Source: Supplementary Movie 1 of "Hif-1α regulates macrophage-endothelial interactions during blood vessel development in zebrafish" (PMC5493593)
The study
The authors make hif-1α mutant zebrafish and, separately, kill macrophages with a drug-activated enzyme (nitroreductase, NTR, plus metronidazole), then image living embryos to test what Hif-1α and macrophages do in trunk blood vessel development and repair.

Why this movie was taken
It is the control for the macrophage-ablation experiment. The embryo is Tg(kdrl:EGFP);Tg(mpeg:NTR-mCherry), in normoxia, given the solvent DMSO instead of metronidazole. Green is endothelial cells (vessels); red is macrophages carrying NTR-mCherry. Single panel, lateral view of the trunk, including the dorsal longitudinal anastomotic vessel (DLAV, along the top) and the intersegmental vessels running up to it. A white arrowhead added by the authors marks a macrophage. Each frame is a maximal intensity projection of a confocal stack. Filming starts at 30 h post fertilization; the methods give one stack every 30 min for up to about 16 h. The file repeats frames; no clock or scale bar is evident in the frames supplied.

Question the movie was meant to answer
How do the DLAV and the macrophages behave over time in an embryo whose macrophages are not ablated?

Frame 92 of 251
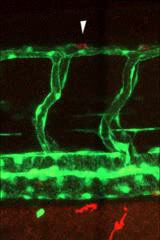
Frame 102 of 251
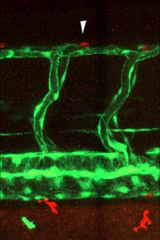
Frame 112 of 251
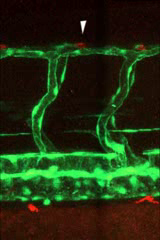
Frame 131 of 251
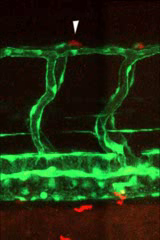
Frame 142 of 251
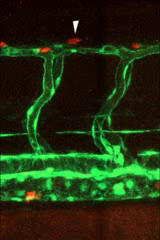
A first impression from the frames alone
A macrophage stops crawling and parks hours before a dorsal endothelial sprout appears at its edge. Seen: the marked macrophage crawls along the DLAV early on. From about frames 92-112 it holds its place relative to the vessels. An EGFP fleck appears beside it at 152, a knob-tipped process at 162-171, and an arch joined to the branched far-side sprout at 185-191. At 162-171 the process seems to start at the macrophage, with no clear separate root on the bright DLAV. Inference: the macrophage may select, prime or tether a future sprout site, so parking would predict sprouting. Alternatively, both cells may respond to the same local cue. The root could also lie on the dim partner DLAV hidden by projection. Macrophage support of vessel joining is known; parking well before the sprout is the less expected part.

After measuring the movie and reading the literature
One macrophage settles before a nearby vessel sprouts
In one normal zebrafish embryo a macrophage on the back slowed and settled about 4.5 hours before a vessel sprout appeared at its edge, but only 1 of the 4 sprouts in that movie began beside a settled macrophage, so there is no sign yet that settling marks where sprouts will form.

What the claim needs most cannot be tested here: removing the settled macrophage before the sprout, and a junction marker to find the root. The test that can be run, whether sprouts start near settled macrophages, gave no support in this movie: 1 of 4 onsets did. Their mean distance is 22 px against 16 px for random positions, and dropping a macrophage cut by the frame edge does not change this. Four onsets chosen by eye exclude only a strong rule.

The observation itself is real. The file holds 25 distinct stacks. With vessel drift removed, the arrowed macrophage's median step falls from 10.7 px per stack to 3.9 px and then 0.6 px. It starts to settle near frame 62 and holds firmly from about frame 122; identity through the dim frames 32-57 is assumed. An EGFP fleck appears at its right edge at frame 152, a knobbed process at 162 and contact with a far-side branch at 172: 4.5 h after first settling, 1.5 h after firm hold. The process need not begin at the macrophage, since an EGFP-positive loop already reaches its other side (inference).

The far-junction macrophage, the only other one trackable inside the field, settles at the same stack. No dorsal green crosses threshold around it, although a weak signal grows on one side late and ends just below threshold.

Dorsal Movie 3 is mixed. One macrophage holds for all 30 stacks, about 70-110 px from both clear bridging sprouts. Yet each of those sprouts has another red body nearby beforehand: one at the field edge for several stacks, one small and seen a single stack earlier. The roots lie on the vessel wall, and one sprout later bends onto a macrophage. The ablated and mutant movies cannot test dwell.

I favour stage-linked settling plus an endothelial process passing one settled cell; support after contact is plausible, site choice is neither supported nor excluded. Cause and mechanism are untested.

The source paper shows this cell before and with the arch (Fig. 4b), draws macrophages at early sprouts in its model (Fig. 9) and proposes guidance. About a third of wild-type sprouts have no macrophage (Fig. 6e). It does not measure dwell. Zebrafish wounds show similar staying at vessel tips (PMC6028026). What is left is a lead time in one cell.

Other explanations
(1) Macrophage tethers, guides or bridges a process once it arrives, without choosing the site: for, contact from frame 152 to the end, and 1 Movie 3 sprout rooted on the DLAV wall bending onto a macrophage at frames 93-105, plus the paper's ablation; against, contact does not show function. About 50%, can coexist with the main account. (2) Settled macrophage selects or primes the site: for, the order in 1 cell and the nearby red cells before both Movie 3 sprouts; against, 1 of 4 onsets at a settled cell here and the null distance test. About 15%; n is too small to exclude it. (3) Common local cue for both cells: untested, about 25%, overlapping. (4) A passing macrophage precedes the sprout: for, a crawling cell at the central junction at frame 142 around the stub's start and one near the first Movie 3 root at frames 51-57; against, two coincidences at 30-min sampling; about 15%. (5) Artefact of repeated frames or drift: excluded for settling; projection remains a limit for the root. (6) Process made by the macrophage: under 3%, as it becomes an EGFP arch continuous with the far-side branch.

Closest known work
PMC5493593 (source, opened): same cell, contact, macrophage requirement and guidance proposal; no dwell timing. Nearest other paper opened, PMC6028026 (Gurevich 2018): in zebrafish wounds macrophages first localise to the gap between damaged vessel tips, appear about when sprouting starts and stay through anastomosis; same stay-and-contact behaviour, but in wounds. It cites Fantin 2010 for macrophages supporting sprouting and anastomosis, including the zebrafish trunk. Fantin 2010, Blood (PMC2981541 tried, not in the open collection): known only by title and citation. PMC6611798 (Haupt 2019; abstract in a check, only reference list passages returned): retinal myeloid cells regulate tip cell selection through Dll1; nearest to 'selects a site', in mouse. PMC3018482: abstract only. Left as new: a lead time of 1.5-4.5 h between settling and one developmental sprout, n=1.

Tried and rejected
Drift as the cause of parking: rejected. First kymograph had blank rows and was redone. Attraction of onsets to settled macrophages: none found with or without the truncated left cell; four onsets chosen by eye, little power; the edge contact alone has P=0.24 by chance, 0.69 for the closest of four. My earlier statement that Movie 3 sprouts arise well away from settled macrophages was too broad: true of the left macrophage, not of the two other red bodies. My earlier statement of no green near the far macrophage is narrowed to none above threshold. The Movie 3 mid-gap green threshold also fires at x=86-140, which includes the lower vessel wall and later lateral spread, so it was not used as a sprout count. Matching to Fig. 4b was by eye only. Movies 4, 7, 8, 9 not opened (later stages or repair).

